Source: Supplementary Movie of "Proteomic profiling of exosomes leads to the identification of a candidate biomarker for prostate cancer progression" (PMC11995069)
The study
The authors isolate exosomes (small secreted vesicles) from two human prostate cancer cell lines, LNCaP and PC-3, which are known to differ in metastatic potential. They compare the protein contents of these exosomes and test how cells behave when exosomes or a selected protein are changed.

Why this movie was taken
It is part of the first tests of whether exosomes affect cell behaviour in culture. Four panels are shown on a slide with printed text. Top row: LNCaP; bottom row: PC-3. Left column: NM (normal medium, DMEM with 10% FBS); right column: EEM (exosome enrichment medium, described as tailored to each cell line). The images are greyscale transmitted light, apparently with DIC-like relief; no fluorescent marker is mentioned. The frame interval, total duration and scale are not stated, and no clock or scale bar is visible in the frames seen. The green strip under the panels is unexplained and is not a cell signal.

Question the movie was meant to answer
Does exosome-enriched medium affect the motility of LNCaP and PC-3 cells, and how do the two lines compare?

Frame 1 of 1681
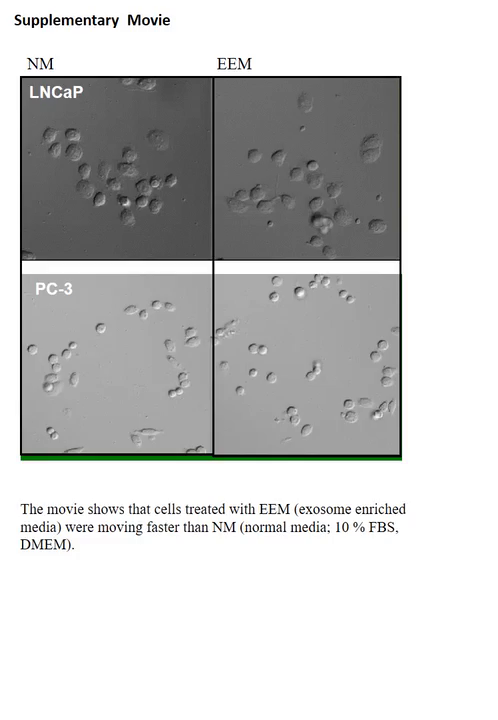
These are two human prostate cancer lines grown sparsely enough for single cells to crawl. In other work, LNCaP, from a lymph-node metastasis, is androgen-responsive, weakly adherent and poorly invasive, whereas PC-3, from bone, is androgen-independent and more aggressive. To crawl, a cell pushes its front out with actin, grips the substrate through integrins and pulls its rear in with myosin. Exosomes, released when multivesicular endosomes fuse with the plasma membrane, could tune this by delivering adhesion proteins, signalling ligands or other cargo. They are far too small to see here, so the movie can only report their effect on cell behaviour. EEM may also differ from normal medium in more than exosomes.

At the start, most cells are weakly spread. LNCaP cells sit in loose groups in both media, some rounded and others flat enough to show internal relief; in EEM, a thin process extends between neighbours. Most PC-3 cells are round with strong relief, single or in pairs, although a few in normal medium are already elongated. This rounding probably reflects recent plating, with adhesions still immature; some pairs could be recent daughters. The caption's claim of faster movement in EEM cannot be judged from one frame, and starting shape and crowding already vary between panels.

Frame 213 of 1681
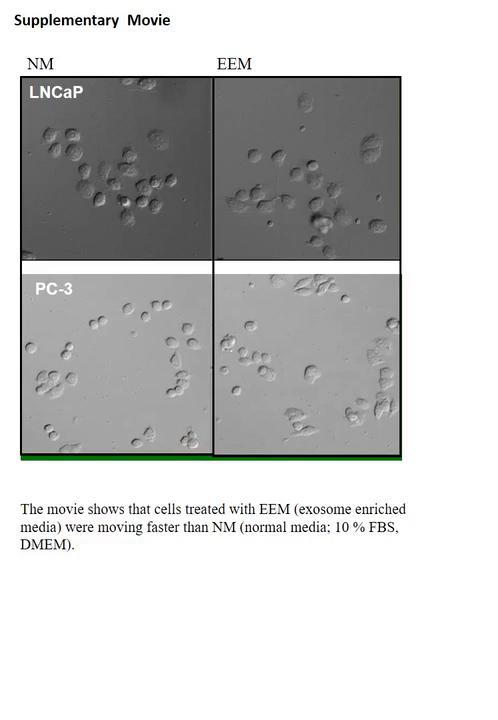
PC-3 cells are now adhering and spreading, and this goes further in EEM. There, cells that began round flatten into broad, ruffled or pointed shapes, most clearly in the upper cluster, the lower trio and the group along one side. One still-round cell leaves the upper group and travels several cell diameters. This probably reflects integrin adhesions maturing while Rac- and Arp2/3-driven actin pushes out lamellae; exosome cargo could promote it, but so could other differences in medium or time since plating.

In normal medium, PC-3 cells also move and regroup but mostly stay compact, and the elongated lower cells round up early, so their starting shape was not lasting polarity. Cells divide in both media. In normal medium, one isolated round cell is replaced by a touching pair. In EEM, the uppermost cell of the lower trio stretches and splits into two small bodies before that group flattens, so some of its new shape comes from daughters spreading. An EEM pair also gives way to a short chain, perhaps by division.

Neither LNCaP panel changes at all, even in fine detail, so those clips are probably paused; this is not evidence that LNCaP cells are immobile.

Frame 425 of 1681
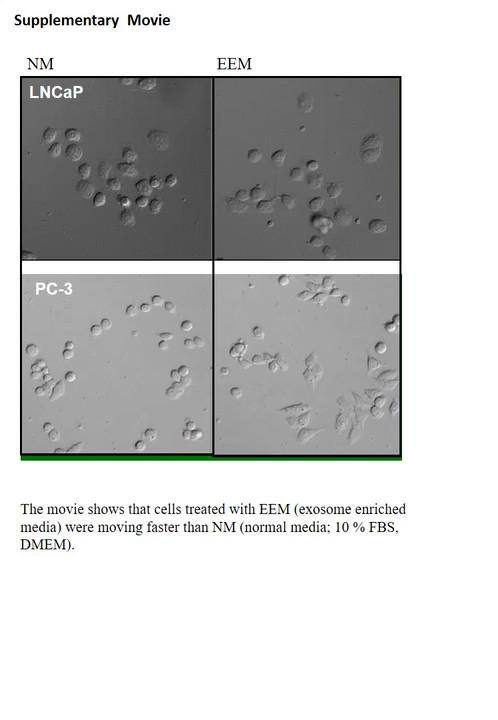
PC-3 cells in EEM are turning early spreading into sustained polarity, while those in normal medium mostly stay compact. The lower trio and the group along one side draw out into flat, pointed shapes with broad lamellae, and the central cell or pair changes from compact to diamond-shaped with opposing tips. Growing adhesions probably let actin protrusion pull against a firmer grip. However, the central cells barely leave their place, so spreading is not the same as faster migration. A round cell does join the nearby chain.

Both PC-3 cultures appear to be dividing. In normal medium, two neighbouring single cells round up and each is replaced by a touching pair, as expected from mitosis; one pair then begins to elongate. In EEM, a rounded pair near the lower side group soon gives way to flat, angular cells, probably daughters re-spreading. Late on, two flat EEM cells seem to round up, perhaps to divide. Divisions therefore contribute to displacement and shape change.

LNCaP remains frozen, so the two lines still cannot be compared.

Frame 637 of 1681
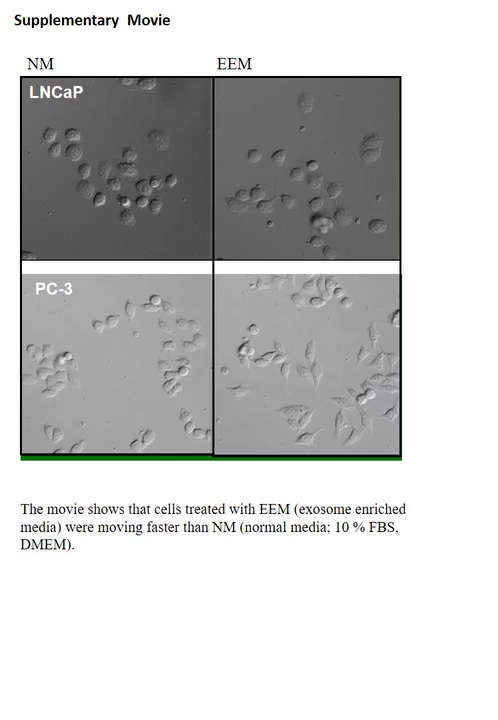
PC-3 cells in normal medium are now spreading too, so EEM may partly bring adhesion forward rather than switch on a unique behaviour. In normal medium, cells of the upper arc become angular or pointed, the side group flattens, and a compact lower cluster opens into a chain. Integrin adhesions have probably matured there later, though serum, density or plating time could also explain the lag.

EEM cells remain more polarised. An isolated round cell spreads into a two-tipped spindle almost in place, and the central diamond resolves into at least two elongated cells lying side by side. The lower trio hardly travels, so strong adhesion may be favouring shape over displacement.

Division continues in both media: a broad cell in normal medium gives way to a round pair, and a round cell in EEM's side group becomes a pair, then flat, angular cells, probably re-spreading daughters. One lobed EEM clump stays unspread, perhaps weakly adherent or blebbing cells. LNCaP is still frozen.

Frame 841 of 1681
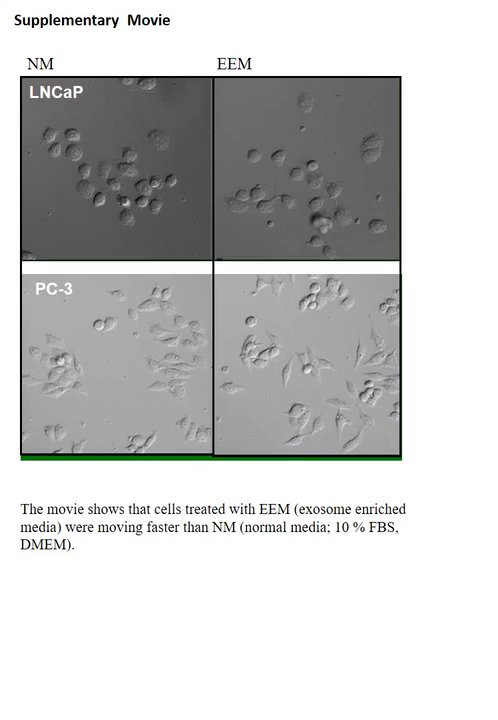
PC-3 cells in normal medium have largely caught up in spreading: the compact chain beside the upper arc opens into flat, pointed cells lying roughly parallel, and the side cluster flattens too. This strengthens the view that EEM mainly advances adhesion, though density or plating time could also explain the lag.

In EEM, one cell shows a clear division. The lowest of the lower trio quickly loses its flat shape, stays round for a while, splits into a touching pair, then re-spreads as two elongated cells moving apart with a thin link between them. Rounding probably reflects adhesion disassembly and cortical myosin tension; the daughters then rebuild adhesions and separate by traction. The central spindles also round up in turn and give a star-like group, probably through further divisions. Meanwhile the neighbouring chain gathers into a tight cluster, suggesting cell–cell contacts pull against spreading.

Normal-medium cells divide as well, so proliferation alone does not distinguish the media. LNCaP remains frozen.

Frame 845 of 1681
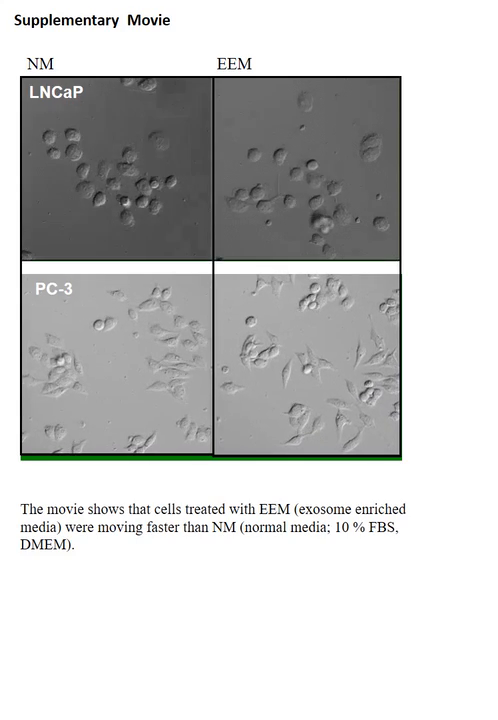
LNCaP cells now begin to move, which supports the earlier reading that their clips were paused; PC-3 cells now hold exactly still, so those clips have probably stopped in turn, and this is not arrest.

The first LNCaP movement is mostly edge remodelling and slight rounding, with little travel. In normal medium, two cells of the upper group of four pull in their thin margins and become more compact, while the large, flat isolated cell reshapes its edge. In EEM, a pointed cell at the end of the linked group rounds up, a nearby single cell becomes more compact, and a cell near the far side shifts by a fraction of its diameter. The thin process between neighbours persists. Weak, short-lived adhesions probably give way to cortical myosin tension, fitting LNCaP's known poor attachment.

Both media show this activity, and the interval is too short to rank their speeds.

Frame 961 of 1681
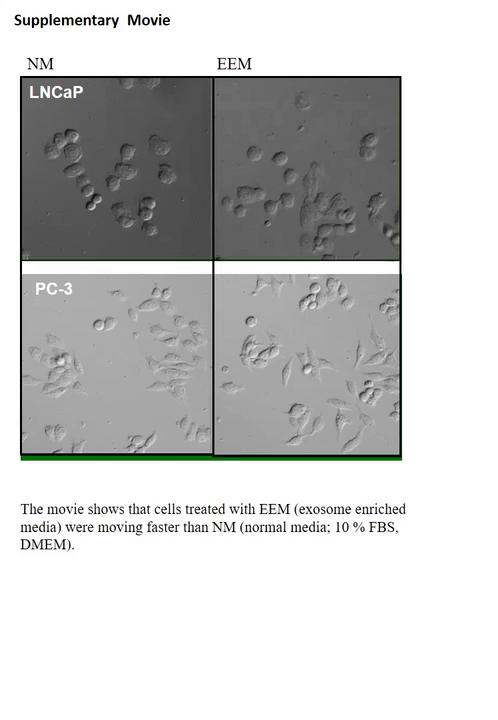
LNCaP cells are rearranging their contacts in both media, but only in EEM does one crowded group spread extensively. There, the compact lobed clump opens out, first gradually and then more markedly late on, into broad flat cells and an upright elongated one, while a nearby cell toward the side also flattens with a ruffled outline. Stronger substrate adhesion and actin-driven lamellae probably outweigh cortical tension there. Exosome cargo could contribute, but most other EEM cells stay compact and new cells enter from one side, so local contacts or crowding could also explain it. The thin process is lost once its neighbours have shifted, perhaps retracted.

A separate pair of EEM cells rotates about its shared boundary, making roughly one full turn in a single direction. The two cells probably crawl in opposite directions along their contact; in other work, pairs and groups of confined cells rotate in this way (PMC4686989).

In normal medium, the central group breaks into pairs and short chains, and the upper four draw together. Cells divide in both media: one rounded normal-medium cell and two rounded EEM cells each give a touching pair.

Cells in EEM do not yet travel faster: their median displacement is about a fifth of a cell diameter in 15 frames, against a quarter in normal medium. PC-3 clips remain stopped.

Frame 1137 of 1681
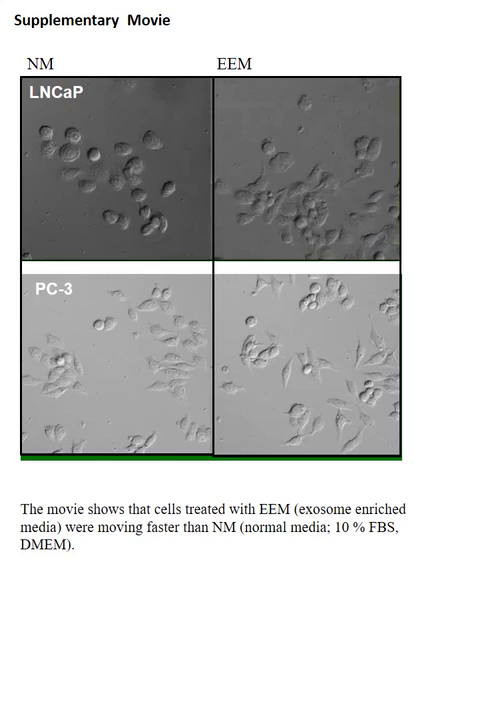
LNCaP cells in EEM now elongate and link up, showing the clearest difference yet between the media for this line. Previously round cells beside the crowded group draw out into spindles and pointed shapes, and the group becomes an interwoven network with long, thin processes, one reaching toward a neighbour near the side. Actin protrusion is probably holding against firmer integrin adhesions, while cell–cell contacts keep the group together; exosome cargo may contribute, but so may other medium components or crowding, which grows as cells fill the lower side.

The change is reversible. An upper cell forms a thin spindle, then its little group becomes compact, sends out a pointed process and shortens again. The lower clump also re-compacts before partly reopening. The rotating side pair makes about one more turn in the same direction; then one partner rounds up and divides, and rotation stops as its daughters spread. Mitotic rounding probably removes the traction that drove the turning. One isolated upper cell barely moves throughout.

In normal medium, cells keep swapping neighbours but stay mostly rounded. One trails a thin tail, then rounds up apart from its group, probably as its rear detaches. EEM thus favours elongation over speed: tracked cells in the two media travel about equally. PC-3 clips remain stopped.

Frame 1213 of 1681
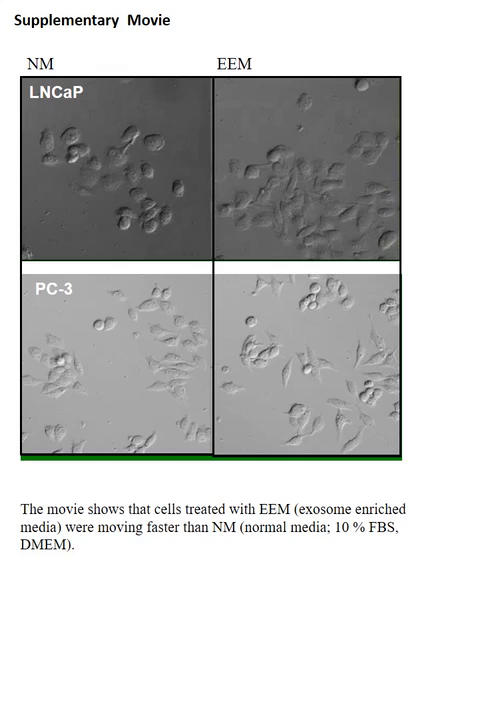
LNCaP cells in EEM are loosening their interwoven network into a wider, flatter sheet while still keeping thin links. The long process toward the side group first becomes a chain-like bridge, then thins and is lost. New spindles and strands soon cross the middle of the sheet, and the lobed clump opens into separate flat or elongated cells. Contacts are probably breaking under myosin-driven pulling, then re-forming as actin protrusions meet neighbours. The second partner of the once-rotating pair now also divides, and its daughters flatten with the earlier two into a spread group of four. The isolated upper cell hardly moves, so EEM does not mobilise every cell.

In normal medium, spreading is no longer rare: central cells temporarily flatten into broad, angular shapes along a sharp shared border, then narrow again. The lower group scatters and regathers. A small cell near the upper group, round since before this interval, lengthens and gives a touching pair, as expected from division.

Both media thus support rapid contact turnover and division, but EEM cells sustain more elongation in a more crowded group, which could itself contribute. PC-3 clips remain stopped.

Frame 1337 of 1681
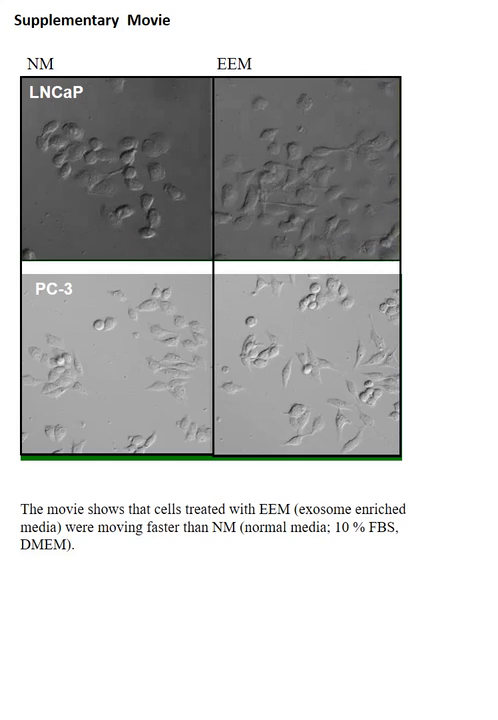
LNCaP cells in both media now pull out long tethers, which weakens elongation as a feature of EEM alone. In normal medium, a central cell stretches into a long spindle between neighbours, then shortens, and a thin process again links a round cell to a flat one by the end. Such tethers probably form when cells crawl apart while an adhesion holds, and shorten as myosin pulls the rear in.

EEM still supports more of them: long, straight strands cross the sheet late on, and a bridge toward the side group re-forms. A bulky cell at the upper edge gives way to a touching pair, perhaps daughters. Cells then loosen from this edge, and one appears farther out, near the still almost immobile isolated cell, suggesting selective dispersal.

Two normal-medium cells divide. A large cell rounds up smoothly, stays round for about 33 frames, furrows into a clear touching pair, and then both daughters quickly flatten into one broad patch. A cell of the upper group stays round for a similar time and also splits. Cortical tension probably holds each cell round until cytokinesis, after which adhesions rebuild within about ten frames. Cells travel in both media, so faster movement in EEM remains unproven; PC-3 clips remain stopped.

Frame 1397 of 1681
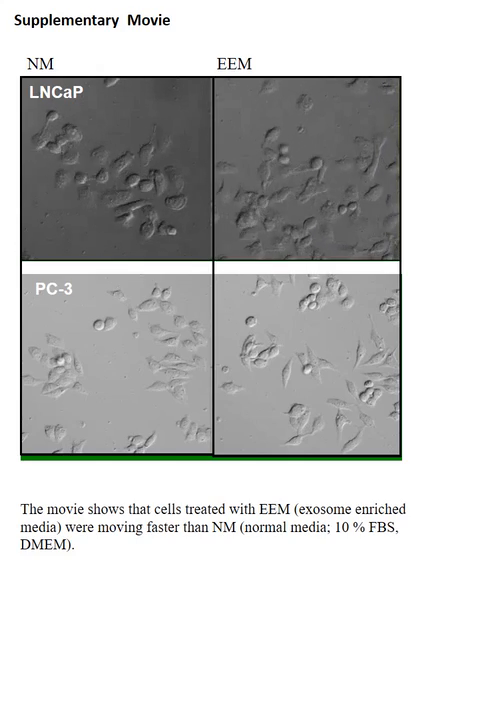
LNCaP cells in EEM are dividing while their network comes apart, so proliferation and contact loss add to the apparent motion. One cell at the upper margin becomes round, stays so, then gives way to a small touching pair; another round cell on the far side also becomes a pair. Both sequences fit mitosis: adhesion release and cortical tension, then cytokinesis. Meanwhile the long strands and the bridge toward the side group disappear, leaving shorter links and more compact cells, so the elongation seen in EEM is again transient. The isolated upper cell still scarcely moves.

In normal medium, a large flat cell narrows and draws out a long, thin tail, and an upper cell becomes joined to its group by a thin tether, probably as adhesions hold while the body is pulled away. Lower cells line up as elongated bodies; the end one becomes lobed, perhaps blebbing. Contacts here turn over rapidly too, weakening a simple claim of faster movement in EEM. PC-3 clips remain stopped.

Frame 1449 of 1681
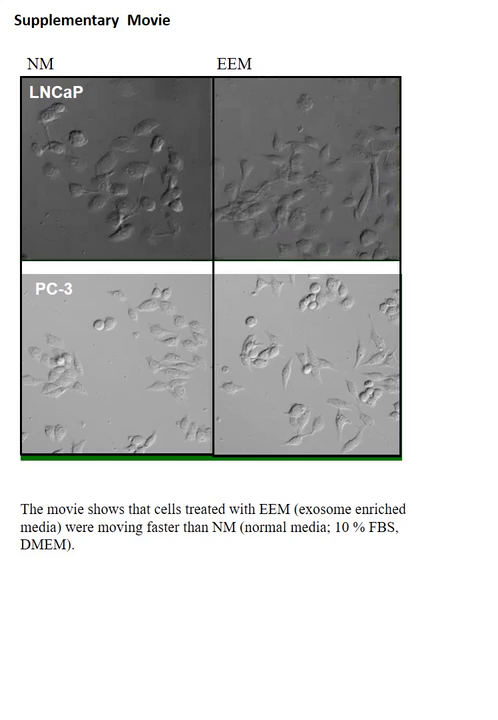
LNCaP cells in EEM rebuild their elongated network soon after it came apart, so the earlier loss was a phase of contact turnover rather than a lasting return to compact shape. The small pair at the upper margin, probably daughters, stays round briefly and then gives way to flat, pointed cells. A round neighbour still tied to the sheet by a long strand also divides, and its daughters soon settle into the same group, so mitosis does not require losing every contact. Strands then extend from the crowded side group across the sheet, and late on, two long spindles lie side by side on the far side. Actin protrusion along neighbours and firmer adhesion probably sustain these shapes. The isolated upper cell still barely travels.

In normal medium, the central group opens into a loose ring as cells move outward. A compact upper cell becomes joined to lower cells by a very long, thin tether, probably a retained adhesion drawn out during separation, while several cells flatten. This dispersal is considerable, so EEM's distinction remains denser, more sustained elongation, not clearly faster movement. PC-3 clips remain stopped.

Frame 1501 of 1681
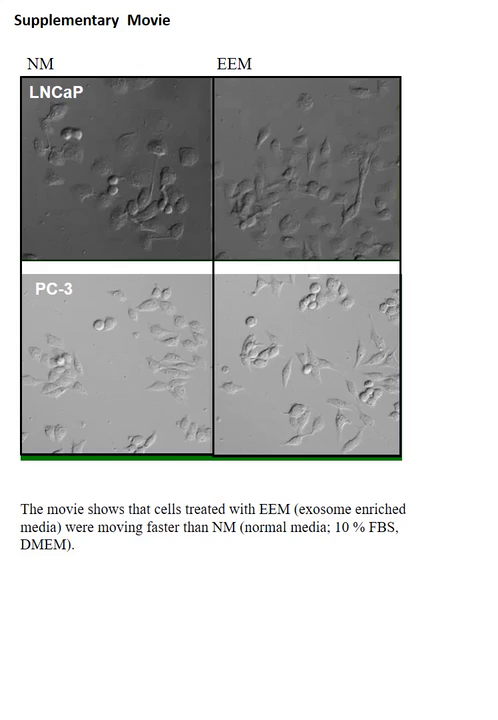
LNCaP cells go through a burst of division in both media. In normal medium, two touching cells at the lower end of the central group divide in turn; a central cell and one in the upper group then round up and each becomes a pair by the end. In EEM, a cell at the tip of a long strand and another below the far-side spindles do the same. Most of these cells stay round for about 30 frames in either medium, as expected if cortical tension rises before cytokinesis on a similar timetable. Neighbours' processes still reach the rounded central cell in normal medium and the strand-tip cell in EEM, so contact outlasts the loss of spreading. In normal medium, the compact upper cell's thin tether becomes a thicker tail reaching the lower cells, probably as cytoplasm fills it or a neighbour spreads along it.

In EEM, the strands from the side group shorten and break late on, and spindle-shaped cells stand apart along the upper margin, again suggesting contact turnover. The long spindles on the far side persist, and the isolated cell barely moves. Proliferation in normal medium is thus at least as evident as in EEM. PC-3 clips remain stopped.

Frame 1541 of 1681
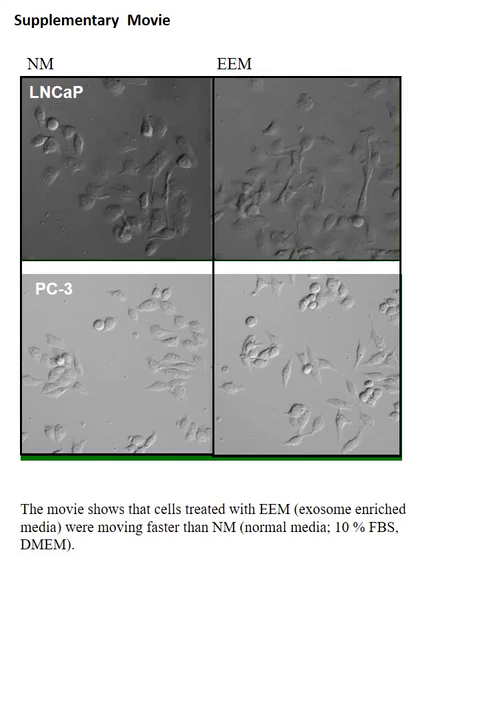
LNCaP daughters in normal medium now rebuild adhesions after the burst of division, which strengthens the reading of those round pairs as mitotic. The lower pair is the first to lose its round shape; the central pair sends out a short process and then flattens, and the upper pair loosens into separate, more elongated cells. Actin protrusion probably resumes as cortical tension falls. The compact upper cell's tail thins and is lost while the cell stays compact, suggesting its rear adhesion has released. Meanwhile, lower cells briefly curve around an open space, and a long strand runs from them to a cell at the side. A different upper-group cell becomes smooth and round late on, perhaps entering mitosis.

In EEM, strands grow again from the side group and form branched links among the spindle cells, so contact turnover continues. A cell at the foot of the persistent long spindles rounds up, but no division is seen yet. The isolated cell still barely moves. Strong elongation and remodelling in both media leave faster EEM movement unproven; PC-3 clips remain stopped.

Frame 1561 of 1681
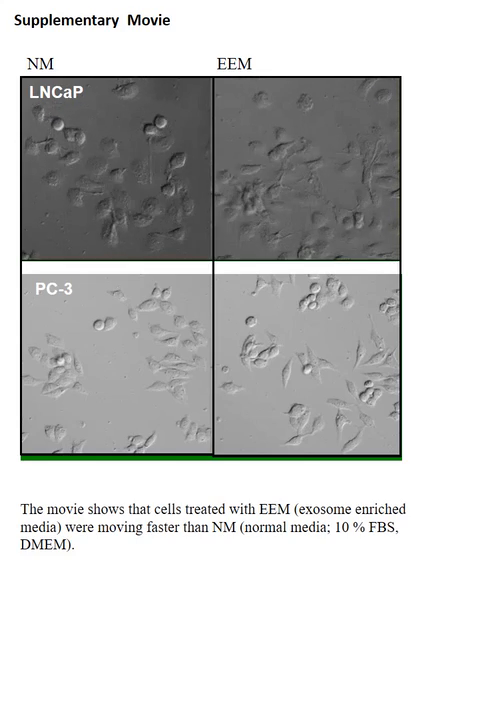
LNCaP cells in EEM complete a division: the cell that rounded at the foot of the long spindles stays round briefly, then gives way to a touching pair that remains compact, confirming the suspected mitosis. The spindles beside it shorten and loosen at about the same time, perhaps because rounding removed an anchoring contact. A very thin strand from across the sheet reaches beside this cell just before it splits and, although it bends, still crosses the gap at the end, so some contacts persist through a neighbour's division. The isolated upper cell still barely moves.

In normal medium, the compact upper cell is again joined to the lower cells by a long, straight tether, so its earlier rear release was incomplete or a new contact formed. The tether's lower end later appears free. Beneath it, a sinuous strand of cells pulls apart into compact bodies, probably by myosin-driven contraction. An angular neighbour rounds up against the compact cell, perhaps entering mitosis, while the round upper-group cell has not yet divided.

Faster EEM movement remains unproven; PC-3 clips remain stopped.

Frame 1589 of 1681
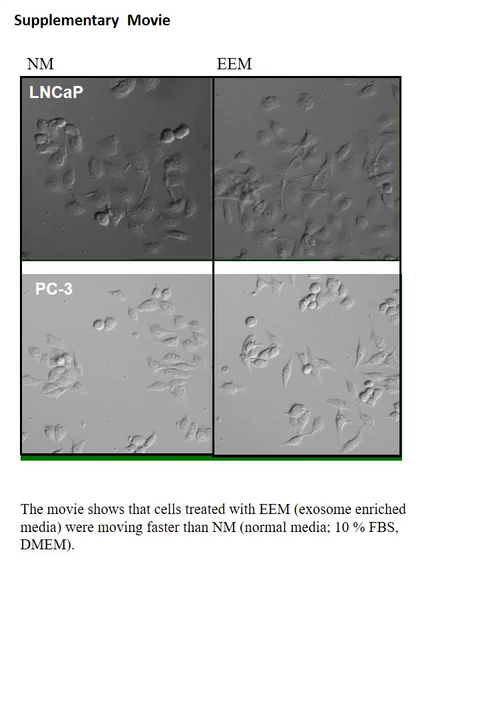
LNCaP cells in normal medium complete the suspected upper-group division: the round cell soon becomes a touching pair, confirming mitosis, and the group later curves into a ring as contacts rearrange. The compact tethered cell rounds up beside its already round neighbour; these are two existing cells, so their late resemblance to daughters is not evidence of division. Its tether pulls free at the upper end and remains as a shorter, thicker process on the lower cells, probably because the rounding cell lost its hold. A round cell at the side flattens without a clear division, and cells there form a ladder-like chain. Late on, an upright lower cell quickly rounds up, perhaps entering mitosis or losing adhesion.

In EEM, the compact daughters at the foot of the spindles are no longer distinct, probably having re-spread. Long strands and spindles again grow across the sheet, continuing the cycle of contact loss and renewal, while the isolated upper cell barely moves. Remodelling in both media still leaves faster EEM movement unproven; PC-3 clips remain stopped.

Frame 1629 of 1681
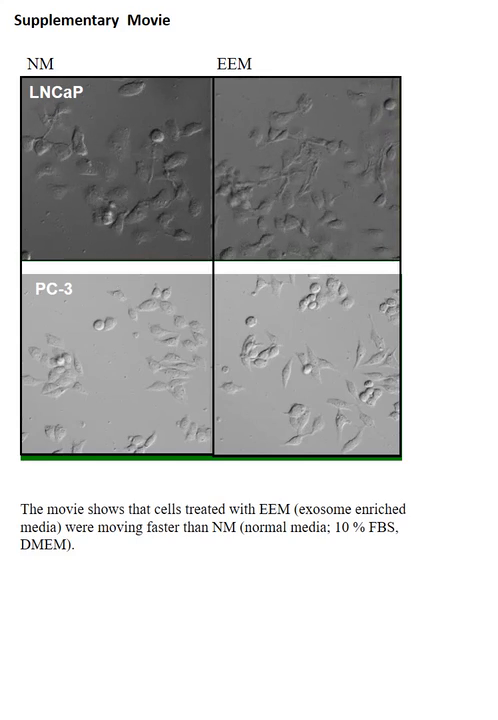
LNCaP cells in normal medium complete another division beside the tethered cell. Its rounded neighbour gives way to two smaller round bodies, making a row of three, and these daughters soon elongate and move away, as expected when cortical tension falls and adhesions re-form. The compact cell itself stays round and undivided, with a long process again reaching the cells below, so its earlier detachment was not final. The lower cell that rounded up stays smooth for much of the interval, then becomes irregularly lobed. This could be cytokinesis or blebbing, including early death; no clean daughter pair is visible. The upper ring opens into branched and angular cells, while lower cells form a strand toward the side.

In EEM, small upper-margin cells draw out into spindles, and one comes to link with the nearly stationary upper cell, ending its isolation. A long bridge from the side group crosses toward the central strands, and a cell at the far upper edge becomes smooth and round, perhaps entering mitosis. Contacts are renewed in both media, so faster EEM movement remains unproven; PC-3 clips remain stopped.

